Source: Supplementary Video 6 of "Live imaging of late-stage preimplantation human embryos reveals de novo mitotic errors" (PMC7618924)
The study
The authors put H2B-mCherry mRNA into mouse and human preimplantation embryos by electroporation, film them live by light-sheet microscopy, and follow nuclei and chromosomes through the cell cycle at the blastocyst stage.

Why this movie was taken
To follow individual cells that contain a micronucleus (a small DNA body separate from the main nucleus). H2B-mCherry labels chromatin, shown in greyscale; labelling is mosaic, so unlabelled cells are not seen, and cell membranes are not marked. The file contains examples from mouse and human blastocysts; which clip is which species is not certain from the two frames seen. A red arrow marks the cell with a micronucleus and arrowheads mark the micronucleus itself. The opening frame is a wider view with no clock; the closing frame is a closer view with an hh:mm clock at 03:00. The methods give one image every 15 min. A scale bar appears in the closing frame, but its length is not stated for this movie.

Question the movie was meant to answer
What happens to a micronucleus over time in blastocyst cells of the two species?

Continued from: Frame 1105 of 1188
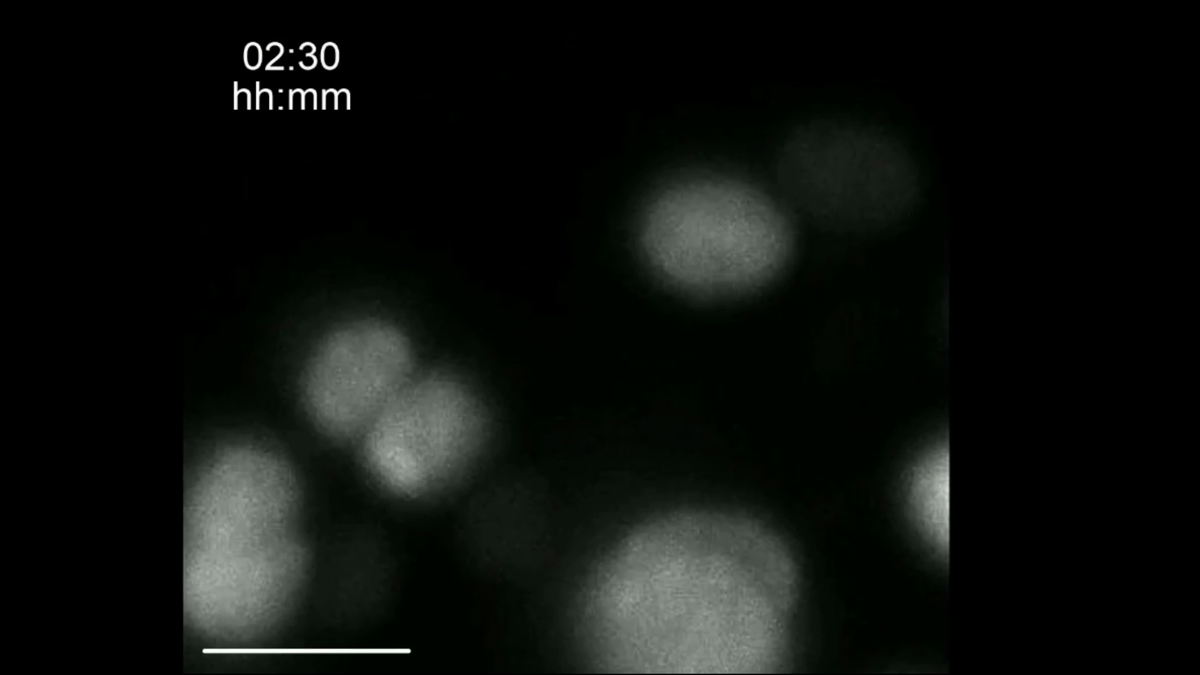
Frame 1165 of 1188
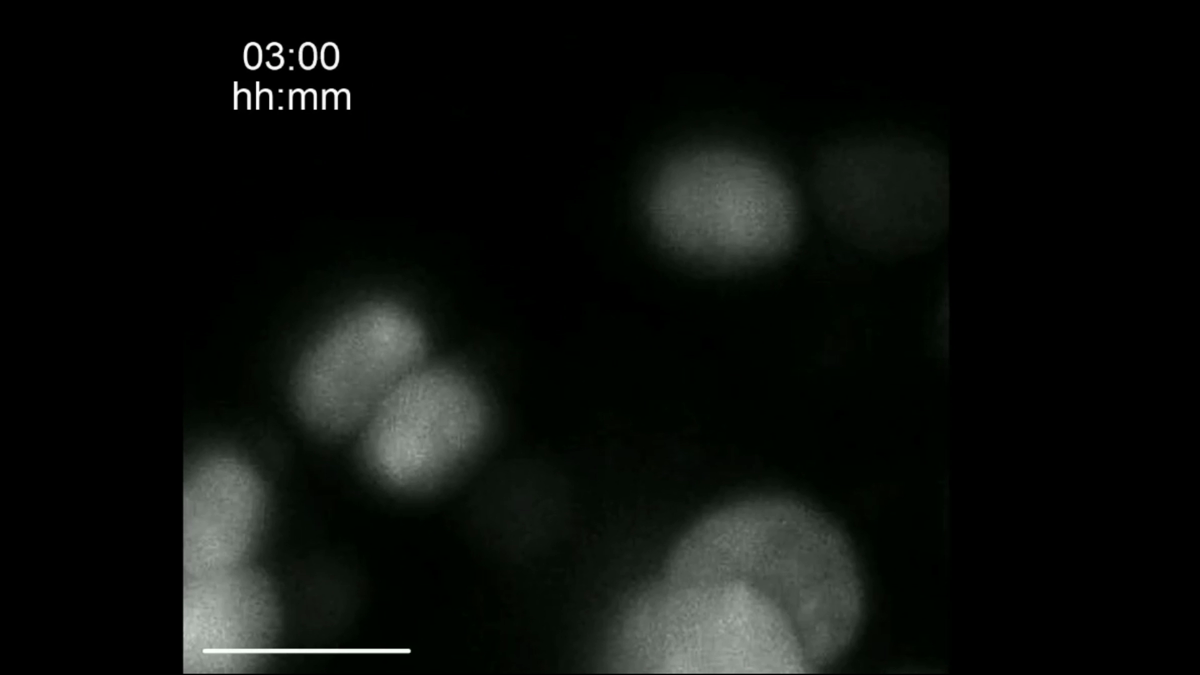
The human daughters remain in interphase to 03:00, about 1 h 45 min after their separate nuclei appeared, and still no micronucleus separates from either one. This favours stable reincorporation, as expected if one re-formed envelope enclosed the returned DNA with the other chromosomes.

The compact bright patch at the edge of one daughter blends into a broader brightness by 02:45, while the sister lengthens and has its own brighter end by 03:00. Because neither patch is a lasting, outlined body, my suggestion that the first marked rejoined DNA or an overlying micronucleus is weakened; uneven chromatin or a changing tilt is likelier. The sister's lengthening could likewise be tilt, growth or pressure from neighbours.

Neighbouring nuclei slide too: a large mass resolves into two overlapping nuclei, and a bilobed one shows a cleft, probably between two. Such overlap shows why a body hidden in depth cannot be fully excluded, and H2B alone cannot show whether the returned DNA is intact.

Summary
Blastocyst cells carry a micronucleus as chromatin separate from the main nucleus, and mitosis can change that because envelopes break down and the spindle sorts whatever it can attach. H2B-mCherry shows only the chromatin. Each of three marked cells, one mouse and two human, divided once. The human cells almost certainly share one embryo, with the first human clip starting about two hours after the second.

In the mouse cell, chromatin was in prophase by 01:15, a cleft prometaphase-like mass at 01:30, two sets at 01:45 and two nuclei by 02:00. A small micronucleus, lost from view from 00:45 to 01:15 and marked again at 01:30, stayed outside both daughter nuclei to 03:00.

In the first human cell, chromosomes condensed by 01:15, probably formed a plate at 01:30 and separated by 01:45. The micronucleus remained outside throughout and ended against one daughter nucleus. It was already separate about an hour and a half before this clip began, in the other human clip's wide view.

In the second human cell, a larger micronucleus touched the nucleus at 00:00, condensed alongside it at 00:30 and was no longer separate by 00:45. Two sister nuclei appeared by 01:15, without a visible micronucleus to 03:00.

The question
The movie answers partly. It shows two outcomes of mitosis: persistence outside the chromosomes, consistent with passive inheritance, and probable reincorporation. The first human cell shows persistence best (frames 448–721). The mouse clip agrees, but its micronucleus disappears temporarily and changes neighbours (frames 61–280). Reincorporation is supported by merging during condensation and no reappearance in the turning daughters (frames 817–1165), although a body hidden in depth is not excluded. In HeLa cells, too, most micronuclei persist and a minority rejoin during mitosis (PMC7502055).

No membranes prove inheritance. Three selected cells, two from one embryo and each followed for 3 hours, cannot give frequencies or show a species difference: persistence appears in mouse and human, and reincorporation only in human. The two human outcomes do show that both fates can occur in one embryo within hours.

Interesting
1. The micronucleus that probably rejoined was larger (about a third of nuclear diameter, versus a fifth or less) and already touched the nucleus. It may have held a whole chromosome with a working kinetochore; in HeLa cells, kinetochore-positive micronuclei are the ones that tend to rejoin (PMC6679434). Confidence is low with three cells; labelled centromeres and kinetochores, with sequencing of daughters, would test this.

2. The first human micronucleus barely brightened as the main chromatin condensed, then outshone both daughter nuclei at 02:15 and dimmed by 03:00. The other human micronucleus visibly clumped together with its nucleus. The persistent one may follow the condensation cycle weakly or late because import is poor. Confidence is low, since depth and its small size could mimic this; full z-stacks with a nuclear import reporter and a lamin marker would separate these explanations.

3. Cells with micronuclei divided without obvious arrest, passing from smooth nucleus to separated chromatin in roughly 45 minutes in the first human cell. A small micronucleus may not hold the spindle checkpoint or block mitotic entry; in cultured human cells, misaligned micronuclear chromatids did not lengthen mitosis (PMC6051344). Confidence is moderate that these cells divided, but low that timing is normal, as clips were probably selected for division. Comparing mitotic duration with unaffected cells and imaging MAD2 and p53 would test it.

